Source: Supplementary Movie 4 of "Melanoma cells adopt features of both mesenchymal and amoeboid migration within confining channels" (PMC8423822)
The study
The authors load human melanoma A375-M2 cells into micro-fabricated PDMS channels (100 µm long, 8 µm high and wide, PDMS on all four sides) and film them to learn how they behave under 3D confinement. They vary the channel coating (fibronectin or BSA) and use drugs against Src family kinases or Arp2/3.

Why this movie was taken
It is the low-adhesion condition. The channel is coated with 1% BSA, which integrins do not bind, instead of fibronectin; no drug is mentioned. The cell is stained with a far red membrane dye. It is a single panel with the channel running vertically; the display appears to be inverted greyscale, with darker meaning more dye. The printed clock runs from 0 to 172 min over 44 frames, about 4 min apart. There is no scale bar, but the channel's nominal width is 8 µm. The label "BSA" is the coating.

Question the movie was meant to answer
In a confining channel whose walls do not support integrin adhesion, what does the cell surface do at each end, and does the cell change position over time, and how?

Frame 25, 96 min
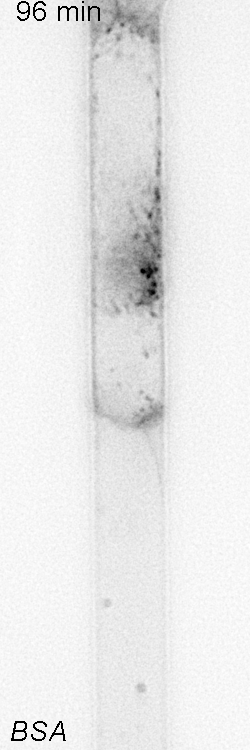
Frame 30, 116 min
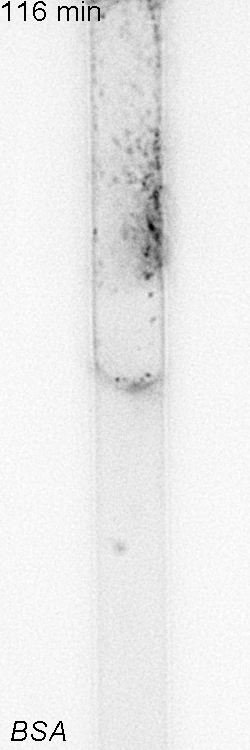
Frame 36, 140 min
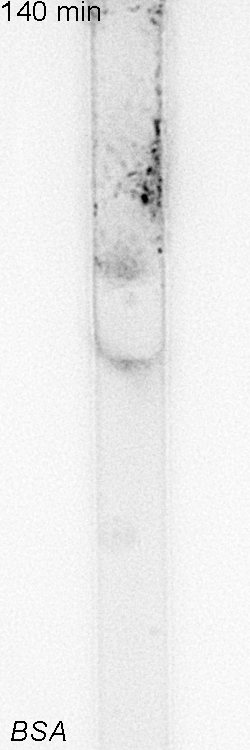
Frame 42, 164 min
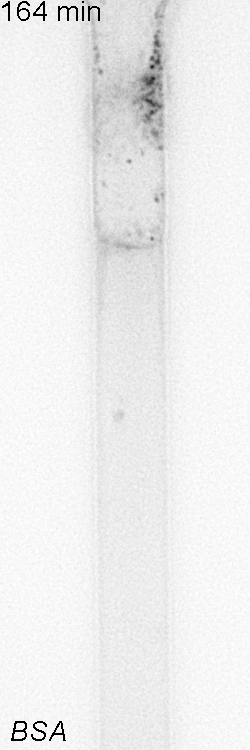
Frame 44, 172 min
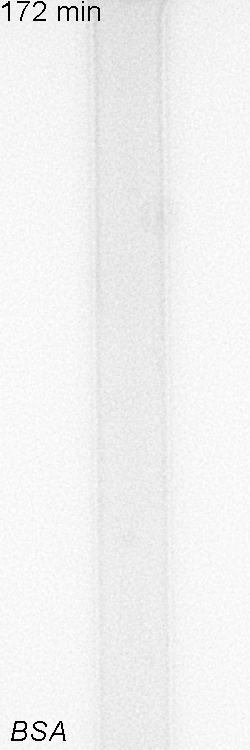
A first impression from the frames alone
Runaway exit: rear speed rises steeply as the cell empties through the mouth, and the rear cup flattens. Seen: successive 4-min rear displacements are about 3, 8 and 26 µm (156-168 min), while the length left in the channel falls only from about 39 to 28 µm before the largest jump. The rear, rounded until 156 min, looks nearly flat at 164 min. Established: for a plug with constant driving force and friction proportional to contact length, this shortening would raise speed much less; a tension-bearing body leaving a narrow tube for open space is driven by a growing pressure difference as its outer part rounds up and enlarges, and a flatter end carries less pressure difference across its surface. Inference: the exit may be a mechanical instability like a droplet leaving a capillary, powered by cortical tension along the whole cell rather than by a migration programme. Fluid pressure from behind would also flatten the rear.

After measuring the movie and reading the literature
One confined cell speeds up sharply while exiting
In the only exit filmed to completion (1 cell), a melanoma cell in a non-sticky channel crept for about 50 minutes with its front near the mouth and then slid out in about 12-16 minutes, going almost three times faster every 4 minutes; the cause was not tested.

What was not tested comes first. The part of the cell outside the channel is out of view, nothing reports tension, myosin, nucleus or pressure, and there is one completed exit in the five movies. The mechanism therefore stays open.

The cell is a melanoma cell in an 8 µm channel coated with BSA, which integrins do not grip. It travels as a plug about 45 µm long, blebbing in front. At 48-100 min its rear advances 0.29 µm/min. Once its front reaches the top of the view, near the mouth, the rear slows to 0.12 µm/min (104-152 min). It then leaves.

The acceleration is seen in this 1 cell. Four-minute rear steps from 152 min are 1.2, 2.9, 8.0 and 25.9 µm; no earlier step exceeds 2.0 µm. Walls stay put and no frames repeat. The contents shift with the rear (3.1 and 7.0 µm by correlation), so the body slides; the last step could be measured only from the rear itself. By correlation, cells in the other four movies do not exceed 3.0 µm per step, though envelope tracking gave up to 5.8 µm for the Dasatinib cell, which I attribute to blebs without having checked.

The flattening is not confirmed. Equally flat rears occur earlier, the measures disagree at 164 min, and the cup is curved at 168 min.

A plug under constant force with friction proportional to length misses by about 6 µm; a tension-driven plug fits the last six positions to 1.2 µm. But that model has an extra parameter, gave 1.9 µm on a second grid and 2.6 µm with a shifted mouth, and fails by 3-5 µm once the slow phase is included. It was not compared with a generic exponential. Tension is my leading inference at about 40%, no more.

Nuclear recoil is known to give exit bursts in tight pores (PMC6627020), although not at 75 µm², close to this channel's 64 µm². Pulling by the outside part and fluid pressure also remain.

The one other cell whose front leaves the view, on fibronectin with CK-666, slowed and did not run away before its movie ended with about 40 µm in view. The count is thus 1 of 1 in BSA and 0 of 1 elsewhere, the latter censored.

The paper shows this cell only to 36 min (Fig 4C) and mentions that fast Dasatinib cells leave channels. What is left as new is a single recorded speed profile. Fast imaging with bulge, nucleus and tracers in view, with and without myosin inhibition, would decide.

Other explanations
1) Nuclear release or recoil, about 20%. For: exit bursts are published (PMC6627020); an organelle-poor region leads the cell at 64-100 min and may be the nucleus. Against: no nuclear marker; that paper saw no speed peak in 75 µm² pores and this channel is 64 µm². 2) The outside part crawls and pulls, or a hold lets go gradually, about 20%. For: outside is unseen. Against: Fig 4B shows no focal adhesions on BSA in the example cell; a single sudden release gives a step, not three rising intervals. 3) Fluid pressure from behind, about 10%. For: rear may flatten for two frames; spots behind the cell at rows 476, 415, 115 could be one particle following the rear. Against or neutral: spots cannot be linked at 4 min, and fluid must fill behind any leaving plug. 4) Constant force with falling friction only, about 5%: poor fit with the mouth at row 0 or 10 (6.1, 5.9 µm), but a mouth position or extra local friction outside the tested range was not explored. 5) Stage motion, splice or clock error, about 3%: walls steady, frames distinct.

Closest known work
Nearest opened: PMC6627020 (passages): HT1080 cells accelerate up to sixfold with nuclear rounding after tight pores; same kind of post-confinement burst, explained by nuclear recoil, absent at 75 µm². Left as new here: the three rising intervals of a whole cell body leaving a long 64 µm² non-adhesive channel, in one cell. PMC11338266 (opened by passages): nuclei in hydrogel channels accelerate inside the channel by elastic release and pushing, and can decelerate on leaving it; no plug expulsion. PMC9968312 (opened by passages): simulated active droplets speed up about threefold inside a wide orifice then return to normal; no long tube. PMC12140350 (opened by passages): Laplace pressure of a liquid interface around neutrophils; not exit. PMC10225623 (not opened; abstract): T cells as viscous drops with cortical tension in micropipettes. PMC8423822 (source, opened): cells leave; kinetics not given.

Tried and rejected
Automatic threshold detection of the rear failed on debris; replaced by kymograph-seeded ridge fits. Outer-edge cup depth unstable. Debris as flow tracers: not linkable. Profile correlation misses the final step in the main movie and searches only about 9 µm per step, so its low maxima elsewhere (0.0-3.0 µm) exclude only steps up to that size; the frame sheets show no larger jump. Envelope tracking of the Dasatinib cell gave steps up to 5.2 µm (middle) and 5.8 µm (rear), against 2.2 µm by correlation; I take the larger values as bleb or threshold jumps, but did not check those frames. Tension model over longer windows failed. My first version called the contents 'two landmarks'; it was the whole intensity profile that was correlated, and this is corrected.

